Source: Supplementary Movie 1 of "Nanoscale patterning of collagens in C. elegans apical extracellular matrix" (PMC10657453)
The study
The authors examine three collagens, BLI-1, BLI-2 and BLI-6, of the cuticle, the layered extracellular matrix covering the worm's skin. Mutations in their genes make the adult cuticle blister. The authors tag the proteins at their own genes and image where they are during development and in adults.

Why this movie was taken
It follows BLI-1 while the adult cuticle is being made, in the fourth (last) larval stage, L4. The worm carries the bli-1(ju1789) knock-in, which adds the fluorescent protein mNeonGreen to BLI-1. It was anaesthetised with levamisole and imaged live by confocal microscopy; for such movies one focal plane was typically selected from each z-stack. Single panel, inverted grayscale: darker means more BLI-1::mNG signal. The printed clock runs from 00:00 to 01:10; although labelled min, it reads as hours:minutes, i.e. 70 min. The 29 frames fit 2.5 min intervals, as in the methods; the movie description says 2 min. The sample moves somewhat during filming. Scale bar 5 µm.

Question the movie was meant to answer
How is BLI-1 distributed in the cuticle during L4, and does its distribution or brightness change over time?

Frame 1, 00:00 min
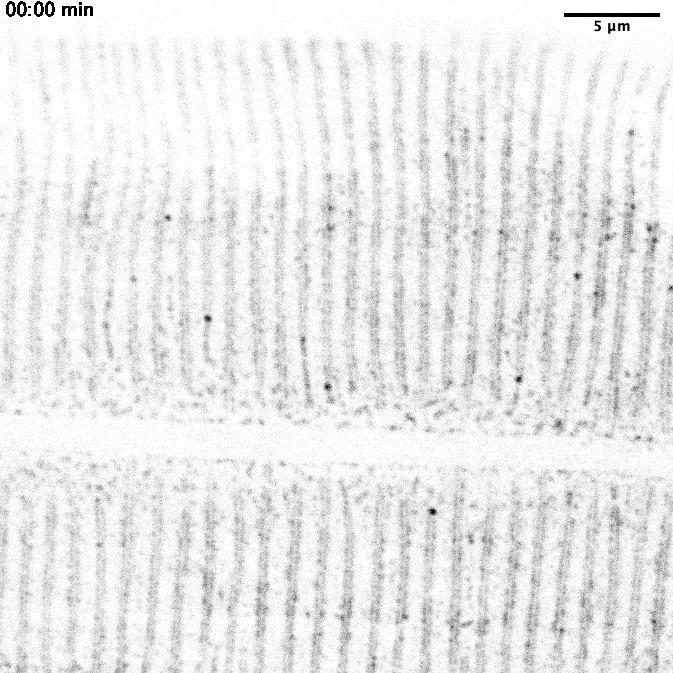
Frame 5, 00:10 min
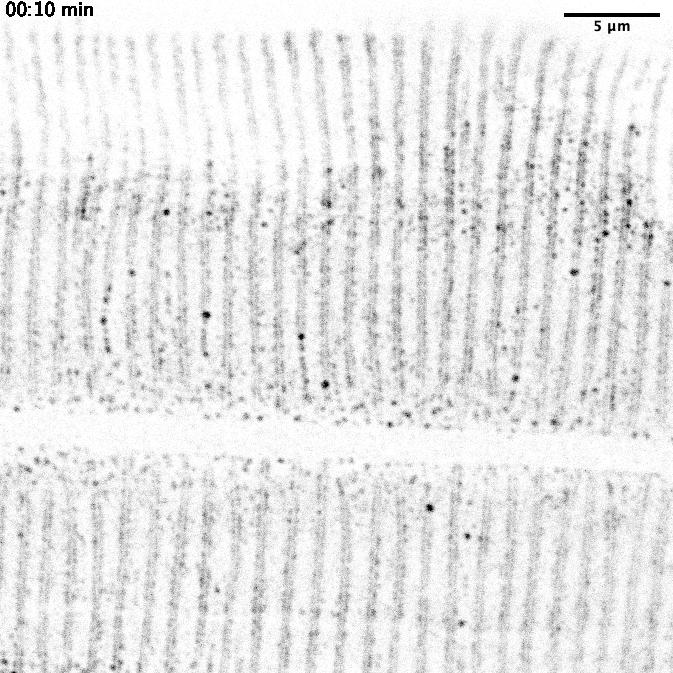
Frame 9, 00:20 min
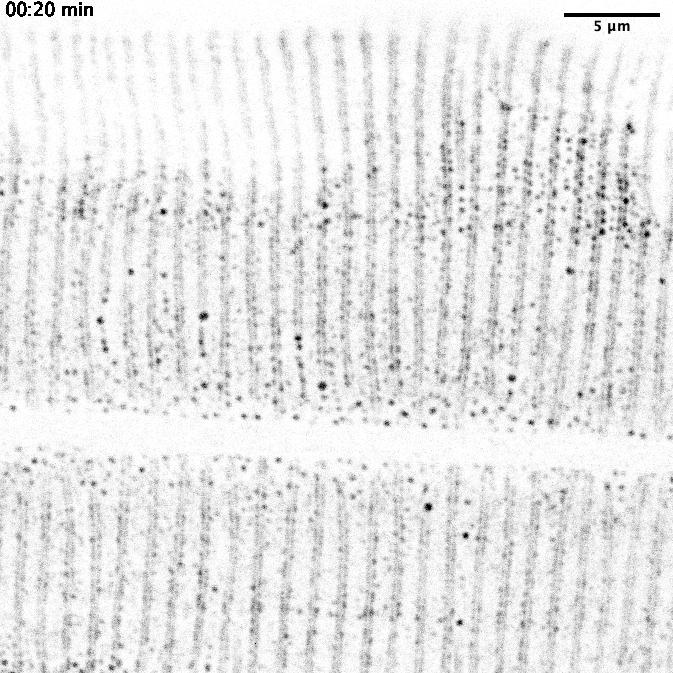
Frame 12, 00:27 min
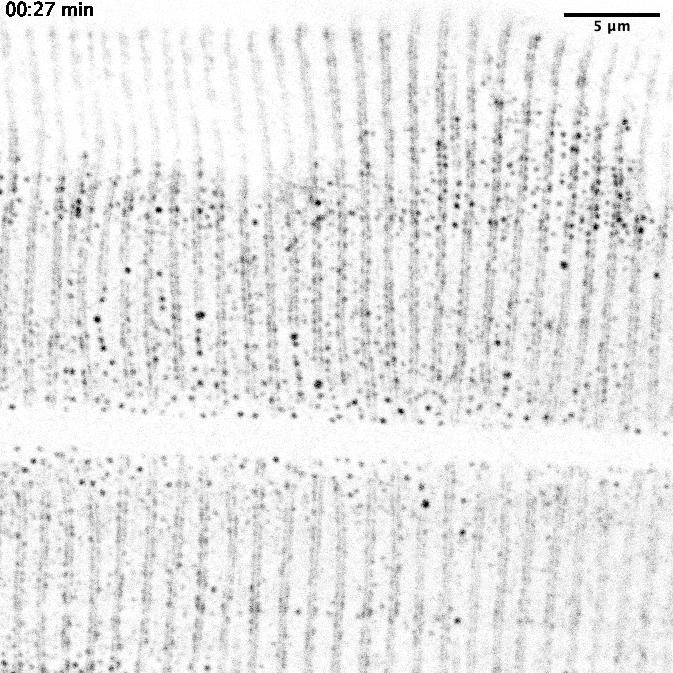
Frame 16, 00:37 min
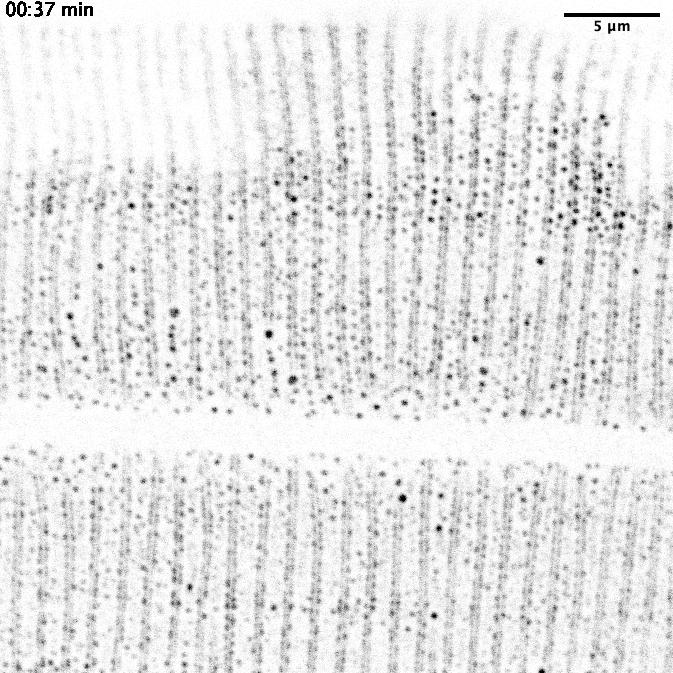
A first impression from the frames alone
Inter-band dots appear as separate puncta before the neighbouring bands split, suggesting two assembly routes. Seen: from about 00:05-00:10, short files of discrete dots stand out in gaps where no continuous BLI-1 band is visible beforehand. The adjacent bands stay mostly continuous until well after 00:20 and only later look like paired rows. The notes report both sets of dots but not this order. Inference: the presumed central strut row may nucleate directly from a dilute pool, while the furrow-flanking rows form by breakup of a pre-concentrated band. One template condensing everywhere would not predict that the BLI-1-poorer place resolves first. Caveat: dots are easier to see on a pale background, so contrast may exaggerate the order.

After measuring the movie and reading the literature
Gap dots only look earlier than band dots
In this one BLI-1 movie, collagen dots between the stripes catch the eye first because their background is pale, but after background correction they do not form before dots inside the stripes, and the idea of two formation processes is already raised in the paper.

The tests that would separate two assembly routes, photobleaching or photoconversion of bands, a furrow marker and full z-stacks, cannot be run on this movie. What can be tested is the order, and that came out against the first reader.

Struts are collagen columns of the adult worm cuticle, in rows flanking each furrow and a more variable central row. The reader saw dots between BLI-1 bands before the bands broke up, and inferred that the central row nucleates from a dilute pool while flanking rows come from a dense band.

The dots are real: they stand out in the upper-right patch by frames 3-5 and persist at the same sites. Their priority is not supported. With contrast measured against the same row, central dots half-form later in 42 of 46 tiles of this worm and earlier in 4. In the claimed patch and frames they lag in 11 of 13 tiles, with a lower fraction of final contrast by 0.13 [0.03-0.22]. The patch lag in minutes is uncertain (9.4, CI -1.5 to 16.8), and a tracking-free measure there is a tie, with gaps slightly ahead from frame 9. So I claim bands first on average over the flanks, and only "no sign of a clear gap lead" in the patch.

The impression has a simple source. Gaps are two to four times dimmer, so equal dots look clearer there, and more of them clear the noise at frame 3 (22% versus 9%). Synthetic simultaneous dots reproduce the illusion, while my measure recovers equal onset and a planted lead.

The starting states do differ: in the lower flank a dilute pool without a ridge at annulus centres, and in the patch at most a faint ridge. This fits two routes, or one condensation rule acting at two concentrations; the mechanism is untested.

The source paper (PMC10657453) already says that central-row dots form from a diffuse pool and suggests possible different processes. Fig 4d, from this movie, labels a central dot later-forming; Fig 4a, Fig 3 and Supplementary Fig 4 give no row timing.

One residue remains. In the BLI-2 movie central dots led in 27 of 33 tiles, but only 3 of 6 in one region, where one subset ran the other way. With one animal per protein this may be stage, region, focus or protein. For BLI-1 the finding is a contrast effect joined to an idea already in print.

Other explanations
1. Gap dots truly nucleate first in BLI-1 (about 7%). For: visual impression; slight tracking-free gap lead in the patch from frame 9; BLI-2 movie. Against: 42 of 46 tiles and 11 of 13 patch tiles.
2. Two distinct routes, pool versus band break-up, whatever the order (about 35%; compatible with the best explanation). For: no prior mid-gap ridge in the lower flank; the paper says so; order differs between the two movies. Against: one condensation rule acting on different starting concentrations fits the BLI-1 movie as well. Needed and not possible here: FRAP or photoconversion of bands, furrow marker, full z-stacks.
3. Drift, focus or splicing (about 5%). The large jumps at 15-16 and 23-24 are about 20 px sideways and fall after the claimed frames; saturation and black clipping are small. Focus cannot be fully excluded in single planes.

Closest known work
PMC10657453 (opened; nearest, the source): same diffuse-pool central row and same suggestion of two processes; what is left as new is only row-by-row timing, which in its BLI-1 movie goes against the first reader. PMC11304992 (opened by keyword; review): passages returned cite the source for struts, no row timing. PMC11529277 (opened by keyword): epicuticlins at adult struts dependent on BLI collagens, no row timing in passages returned. PMC13225626 (search opening only): pre-cuticle DPY-6 blueprint for periodic furrow collagens, not struts. PMC10538796 (search opening only): secretion and assembly of the first cuticle, not struts.

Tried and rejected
The first registration attempts failed (code error; large jumps); a global plus local displacement field worked. For BLI-2, two fiducial tracks partly followed the wrong dot; timing from those runs (registration of) was discarded for the combined track (correlation with last frame from 0.43 up). The first tracking-free mask excluded the developing central row and was biased; replaced by phase masks. Contrast without same-row controls superseded by a check. My earlier statement that gaps are "not first everywhere" is withdrawn: 4 of 46 BLI-1 tiles go the other way.

